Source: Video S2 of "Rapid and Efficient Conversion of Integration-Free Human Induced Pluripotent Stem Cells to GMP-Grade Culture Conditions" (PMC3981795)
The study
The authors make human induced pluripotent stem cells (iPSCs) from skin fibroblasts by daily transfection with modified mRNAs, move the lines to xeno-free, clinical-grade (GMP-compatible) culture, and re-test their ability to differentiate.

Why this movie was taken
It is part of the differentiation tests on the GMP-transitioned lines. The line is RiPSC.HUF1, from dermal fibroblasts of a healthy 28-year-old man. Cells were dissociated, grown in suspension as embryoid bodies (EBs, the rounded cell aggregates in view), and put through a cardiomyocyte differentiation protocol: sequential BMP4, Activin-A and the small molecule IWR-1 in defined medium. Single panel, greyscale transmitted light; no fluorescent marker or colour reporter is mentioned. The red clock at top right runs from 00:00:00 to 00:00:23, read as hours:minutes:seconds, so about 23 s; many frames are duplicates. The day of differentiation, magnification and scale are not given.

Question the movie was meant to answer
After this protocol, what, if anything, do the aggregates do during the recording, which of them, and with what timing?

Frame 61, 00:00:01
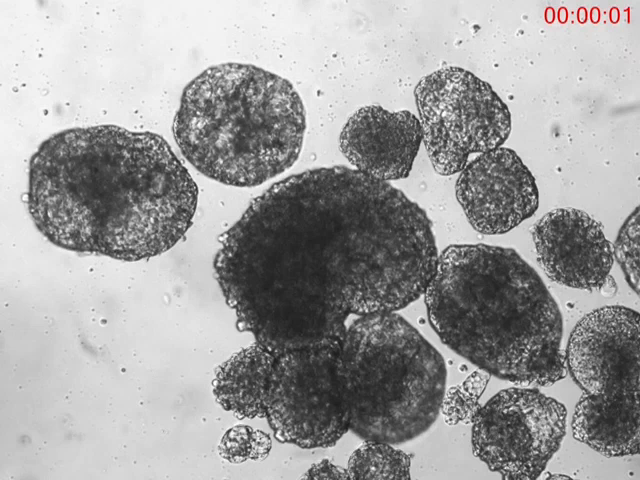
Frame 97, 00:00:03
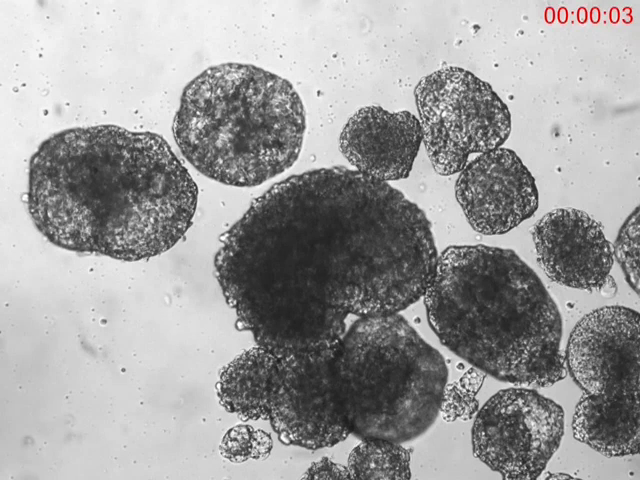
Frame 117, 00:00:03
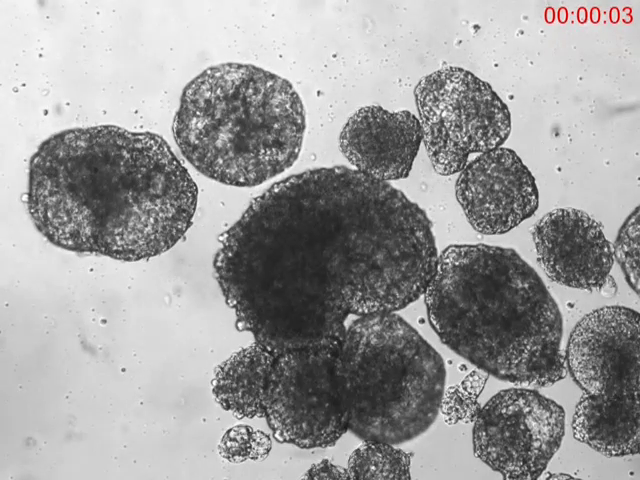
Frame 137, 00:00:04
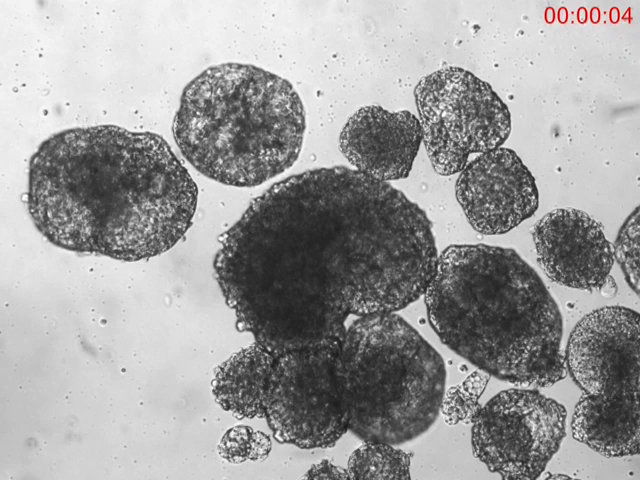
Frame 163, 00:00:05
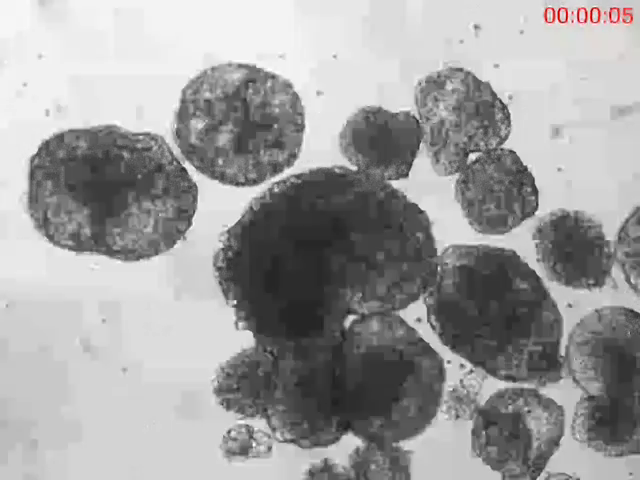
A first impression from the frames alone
The cluster's beats draw a neighbouring body inward, and it does not return all the way. Seen: in the kymograph, the cluster's lower edge dips toward the gap twelve times. Just after each dip the small body's edge rises toward the cluster, then falls back more slowly. The gap is clearly narrower at the end than at the start, and in close-ups from the second half the small body's dark edge stays at the base of the right lobe. The two surfaces approach each other during the beat. Fluid simply pushed ahead of the lobe would instead drive the small body away. Inference: an adhesive or matrix tether, or rolling contact, transmits the pull, and incomplete return lets repeated beats ratchet the bodies together. Contractile work would then promote aggregate fusion, a mechanical role for beating beyond its use as a differentiation read-out. A small body excited by the cluster with a delay, or a slow background drift, remains possible.

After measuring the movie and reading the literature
Beating tissue swivels its neighbour, step by step
Each beat of a heart-muscle cluster tugs a small two-part clump toward it and lets it slide back almost fully, but in 11 of 11 beat intervals the clump stayed turned a little further, about 12 degrees in all, so the gap narrows mainly because the clump turns, not because it is reeled in.

Human iPSC-derived embryoid bodies lie loose in a dish, and a central cluster beats twelve times, about once every two seconds. The first reader saw a small body below it pulled inward at each beat without fully returning. Tracking confirms this: the body moves 3.4-4.5 px toward the cluster at every beat and slides back over about a second, and its resting level creeps inward in 10 of 11 intervals, 5-7 px in all.

The meaning changes once its left-hand partner is tracked. That body is also lifted at each beat, yet ends 4.65 px farther away. Fitted separately, the two turn by 12.3 and 12.8 degrees, with correlation 0.986, and their height difference gives the same angle. They are one rigid clump. The mean of the tracked parts shows no consistent approach (6 of 11 intervals toward, 2 away, 1.1 px in all). What is kept is mainly a swivel.

The turn was anticlockwise in 11 of 11 intervals by three measures. By the height difference, 12.0 degrees accrue during beat and early relaxation and 0.8 during rest. The step is made within about 6 frames of onset and partly given back. It is uneven: two intervals supply nearly half. An oval EB touching the cluster did not turn. Against a clean story, other bodies do drift: one moves 4 px out of step with these beats, and a small doublet turns 9.9 degrees the other way, half of it at rest.

That is what is seen. The cause is inferred: contraction could not be blocked, adhesion disrupted, or calcium and depth imaged. Passive, beat-driven, off-centre pulling is likely. Its carrier is open. I first favoured pulling by the right lobe as its underside rises, but the body moves about 4 frames before that rise and in step with the doublet and another clump, which favours fluid drawn in or a shared tether. Contact remains possible, since the clump and lobe come to overlap in projection. Self-beating of the clump is unlikely given its rigid motion but not excluded. Contraction-driven fusion is not shown, and the clump is cut by the frame edge, so its true centre is unknown.

S3 has no comparable clump and shows no similar turn, while its loose EBs drift; S1 cannot test it. The source paper says only that the cells beat, and Figures 3, 4, 5 and S3 show no EB motion. Mechanical communication between beating spheroids is known, as is cardiac spheroid fusion. What remains is one clump's per-beat swivel: real, modest, unreplicated.

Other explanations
1. Fluid entrainment or a shared tether as carrier (40%). For: doublet and clumpR move inward with zero lag to the body. The first reader's statement that fluid would only push bodies away is not safe: a retracting surface draws fluid in. Against: faint specks beside the body move 0-1 px while it moves ~4, but they may lie on the dish.
2. Slow drift as sole cause (7%). For: other bodies do drift. bodyR goes -4.1 px, mostly in rest (-3.0) and not in step with these beats; the doublet turns +9.9 deg, half in beats (+5.0) and half in rest (+4.9), then stalls after interval 6; smallR shifts +1 px; S3 EBs drift up to 5.3 px. Against: 11 of 11 phase-locked steps with almost none at rest.
3. The clump itself beats (13%). For: it moves before the lobe patches reverse. Against: within-body patches move as one rigid piece, always locked to the cluster. Not excluded without calcium imaging.
4. Linear ratchet / fusion (10%). Against: partner +4.65 px away; mean of tracked patches inconsistent (6 of 11 toward, 2 away). Caveat: the clump is cut by the frame edge, so its true centre is unknown.
5. Compression artefact (<2%): blurred frames exist (37, 685, 703), but two separate fits and an independent height measure agree.

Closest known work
Nearest opened: PMC8313529 (passages): two self-beating cardiac spheroids without direct contact communicate mechanically through a shared probe and synchronize under compression. Same: a beat transmits force between aggregates. Left as new: a passively carried neighbour that keeps a small turn after each beat, in one clump.
PMC5929561 (passages): cardiac spheroids fuse over hours; it cites slowed fusion of mesenchymal spheroids after cytochalasin D and Y-27632. Same: cardiac aggregates joining. Differs: hours, sorting and cytoskeleton; the passages read do not test beating as a driver.
PMC7387529 (keyword opening only; no relevant text): non-cardiac spheroid fusion.
PMC5797104 (abstract only): cardiomyocytes entrained by a mechanical probe. PMC8367964 (abstract only): translation and rotation of a vibrated disk, a physical analogy.
Nine searches of open-access titles and abstracts found no report of a beating EB turning a neighbour stepwise; absence there is weak evidence.

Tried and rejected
- Gradient registration failed, giving false 4-9 px shifts on static EBs; replaced by cross-correlation and rigid fits.
- body_left2 template clipped at the frame edge; refitted in a check.
- Optical flow not used for net motion: unreliable first-to-last.
- Free-particle test of fluid flow: too few, faint, unknown height; indecisive.
- Gear-like counter-rotation of the two small bodies: rejected, same sense and angle.
- Simple approach of the clump as main net motion: rejected.
- Direct pull by the lobe's upward stroke: weakened, the body leads by ~4 frames.
- Rotation of S3 bodies: none comparable.

